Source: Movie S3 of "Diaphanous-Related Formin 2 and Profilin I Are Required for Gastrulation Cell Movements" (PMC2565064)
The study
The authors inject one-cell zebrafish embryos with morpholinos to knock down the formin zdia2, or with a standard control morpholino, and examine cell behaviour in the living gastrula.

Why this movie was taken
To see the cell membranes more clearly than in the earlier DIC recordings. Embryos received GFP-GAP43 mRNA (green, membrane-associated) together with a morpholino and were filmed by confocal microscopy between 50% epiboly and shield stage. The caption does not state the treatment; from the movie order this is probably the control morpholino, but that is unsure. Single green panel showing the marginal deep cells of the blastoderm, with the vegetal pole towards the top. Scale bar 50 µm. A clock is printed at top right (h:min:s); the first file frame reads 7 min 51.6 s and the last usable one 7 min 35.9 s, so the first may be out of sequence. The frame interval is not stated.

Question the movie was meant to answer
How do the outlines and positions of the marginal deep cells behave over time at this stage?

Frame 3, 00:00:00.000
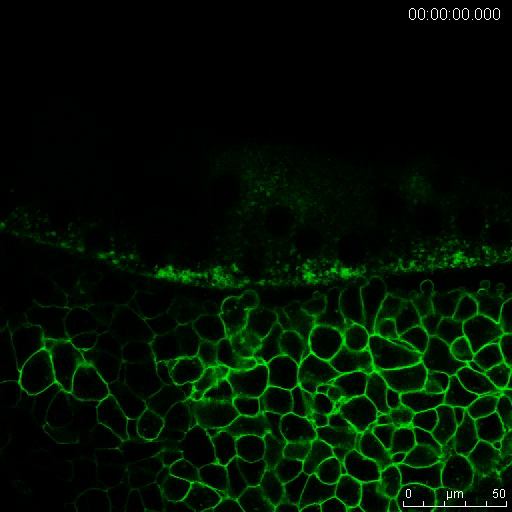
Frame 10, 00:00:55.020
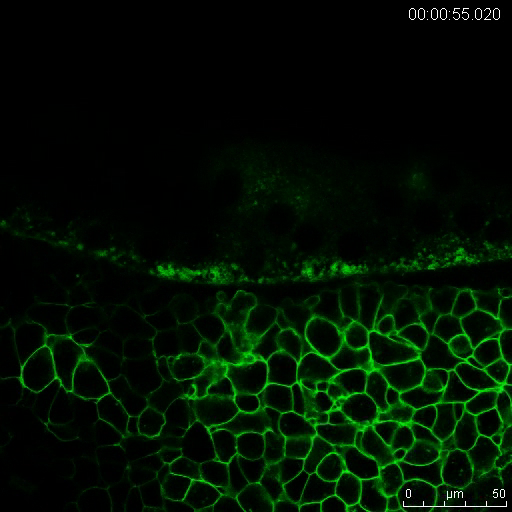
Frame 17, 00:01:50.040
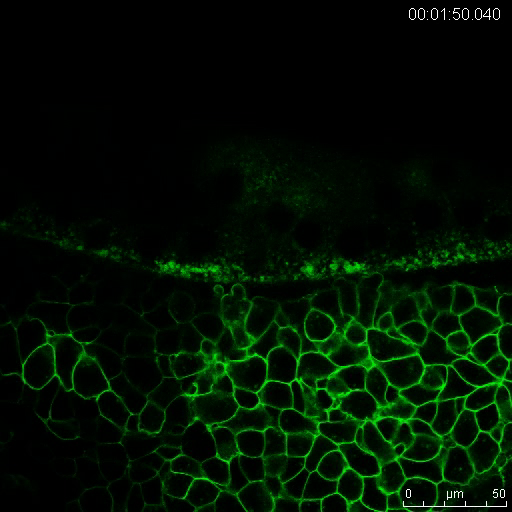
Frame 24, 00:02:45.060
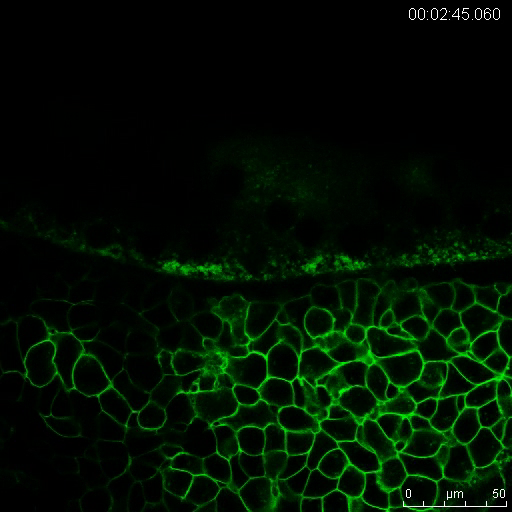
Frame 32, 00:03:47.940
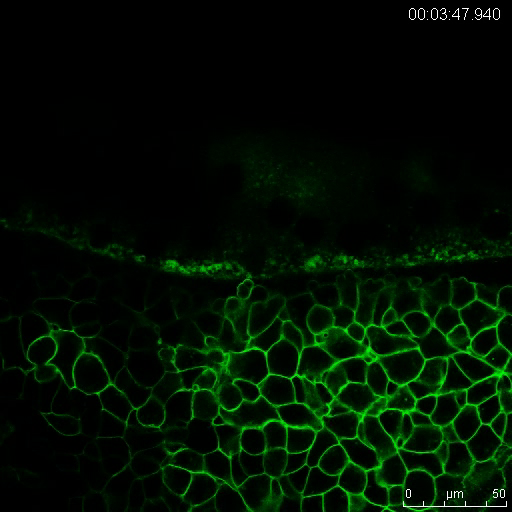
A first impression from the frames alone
Two adjacent rounded deep cells shrink together in the optical section. Seen: the large rounded profile falls from about 18 µm to about 14 µm by frame 17 and keeps shrinking and losing rim sharpness until it is only a faint remnant late in the movie. Its smaller rounded neighbour also shrinks, from roughly 12 µm to a remnant of a few µm at frame 61 and in the true last frame (file frame 1). Most polygonal cells around them keep their size. Inference: two neighbours leaving the plane together, while surrounding cells close over the space, could be ingression or radial intercalation. The notes recorded only the first part of this in one cell and reported no clear internalisation. Established: marginal deep cells begin internalising between 50% epiboly and shield. A tilt of the section is the main alternative, because front-row cells become crisper over the same period.

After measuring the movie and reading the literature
A dividing cell mistaken for a shrinking cell
In a living fish embryo, a large round cell that seemed to shrink beside a smaller neighbour first split in two; afterwards one daughter and the neighbour faded from the single imaging plane, for a reason this film cannot reveal.

What cannot be tested should come first: this film has one focal plane and no nuclear or fate marker. It cannot show whether any cell moves inward.

The first reader saw a large rounded deep cell and a smaller neighbour shrink together and suggested paired ingression. Both profiles do shrink. But one of the two, the large cell, divides. It begins round, about 17 µm across, stretches to an aspect ratio of 1.67 by frame 14, develops notches on opposite sides, and acquires a new membrane across its interior by frame 15. Its interior area then drops in a single frame and stays level through frame 20. The same measurement finds the same signature in 2 of 2 cells at the left edge that are plainly cleaving. Those close more slowly, and the large cell's sister is visible only as an oblique, hazy patch, so a small doubt remains.

The small neighbour behaves differently. It declines gradually from 137 to 32 µm2 with no furrow. After its division the upper daughter also declines, ending at 18 µm2. In both, the interior becomes hazier as the outline shrinks, as when a focal plane passes through a cell's rounded cap.

Why they leave the plane is not settled. Sixteen of 86 tracked profiles lose most of their area, so the pair is not alone. However, the losses are not evenly spread. Among larger profiles, 5 of 16 near the margin are lost against 2 of 48 farther back; in reversed time the marginal count is 0 of 17. This went against my first reading of balanced exchange. A gradient from the margin is what a slowly tilting or slipping section would produce, but marginal internalisation would produce it too. Neighbouring fates are patchy, and the small cell sits close to the field gradient. In the other membrane movie, one cell shrinks by more than half and then regrows, so shrinkage does not by itself mean departure inward.

The paper uses this film for blebs. Figure S3 A-C matches it, rotated, and is labelled control morpholino; S3B even contains another cell in mid-furrow without comment. In the passages read, neither division nor cell loss from the plane is mentioned. The nearest paper opened already tracked deep cells changing depth in three dimensions up to 50% epiboly. What remains is a corrected reading of two cells: one ordinary division, and two departures of unknown direction.

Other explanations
Internalisation or ingression of these cells: for, right place and stage, and net loss in the marginal rows; against, no depth information, the early drop is division, and the small cell is not an outlier from the field gradient (-0.53 SD). About 20% for the later phase of either cell; paired, coordinated ingression about 8%.

Section tilt or slip: for, significant gradient from the margin (p 0.001; p 0.056 for larger profiles), cell sheet moving 20-24 px while the yolk moves 7-9 px; against, no short-range clustering (Moran p 0.37) and unequal fates of neighbours (20 tracked profiles within 40 µm have ratios 0 to 1.99). It cannot easily make the notches and new partition (under 3% for frames 11-15). About 45% as main cause later.

Local exchange between depths: for, patchy fates and the S4 cell that shrinks and regrows; against, losses and gains are not balanced at the margin. About 30%.

Bleaching: lower-field mean falls only from 33 to 29. Death or extrusion: no fragments seen; under 2%.

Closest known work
PMC3744077 (opened, passages), nearest: 3D nuclear tracking of deep cells from sphere to 50% epiboly, with up, down and lateral intercalations. Same: deep cells change depth. Differs: true 3D, earlier stage, no membranes. Nothing new is left beyond one more division and two profiles leaving a plane.

PMC12273642 (opened, passages): marginal mesendoderm ingression and blebbing. Same: region and stage. Differs: actual evidence of ingression.

PMC7335183 (abstract only): oriented epiblast divisions in the zebrafish gastrula. Same: divisions at gastrulation. Differs: studies their orientation in dorsal epiblast.

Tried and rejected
My first reading, that losses and arrivals balance and have no spatial pattern, failed a permutation test and a margin/far split and was withdrawn. Segmentation without births was replaced; its successor merged the two daughters at about frames 11-27, so outline fitting and fixed thresholds were used. A local-threshold control on the left cells leaked and was rerun with fixed thresholds. Yolk vacuoles were too dim and compressed to serve as a focus gauge.

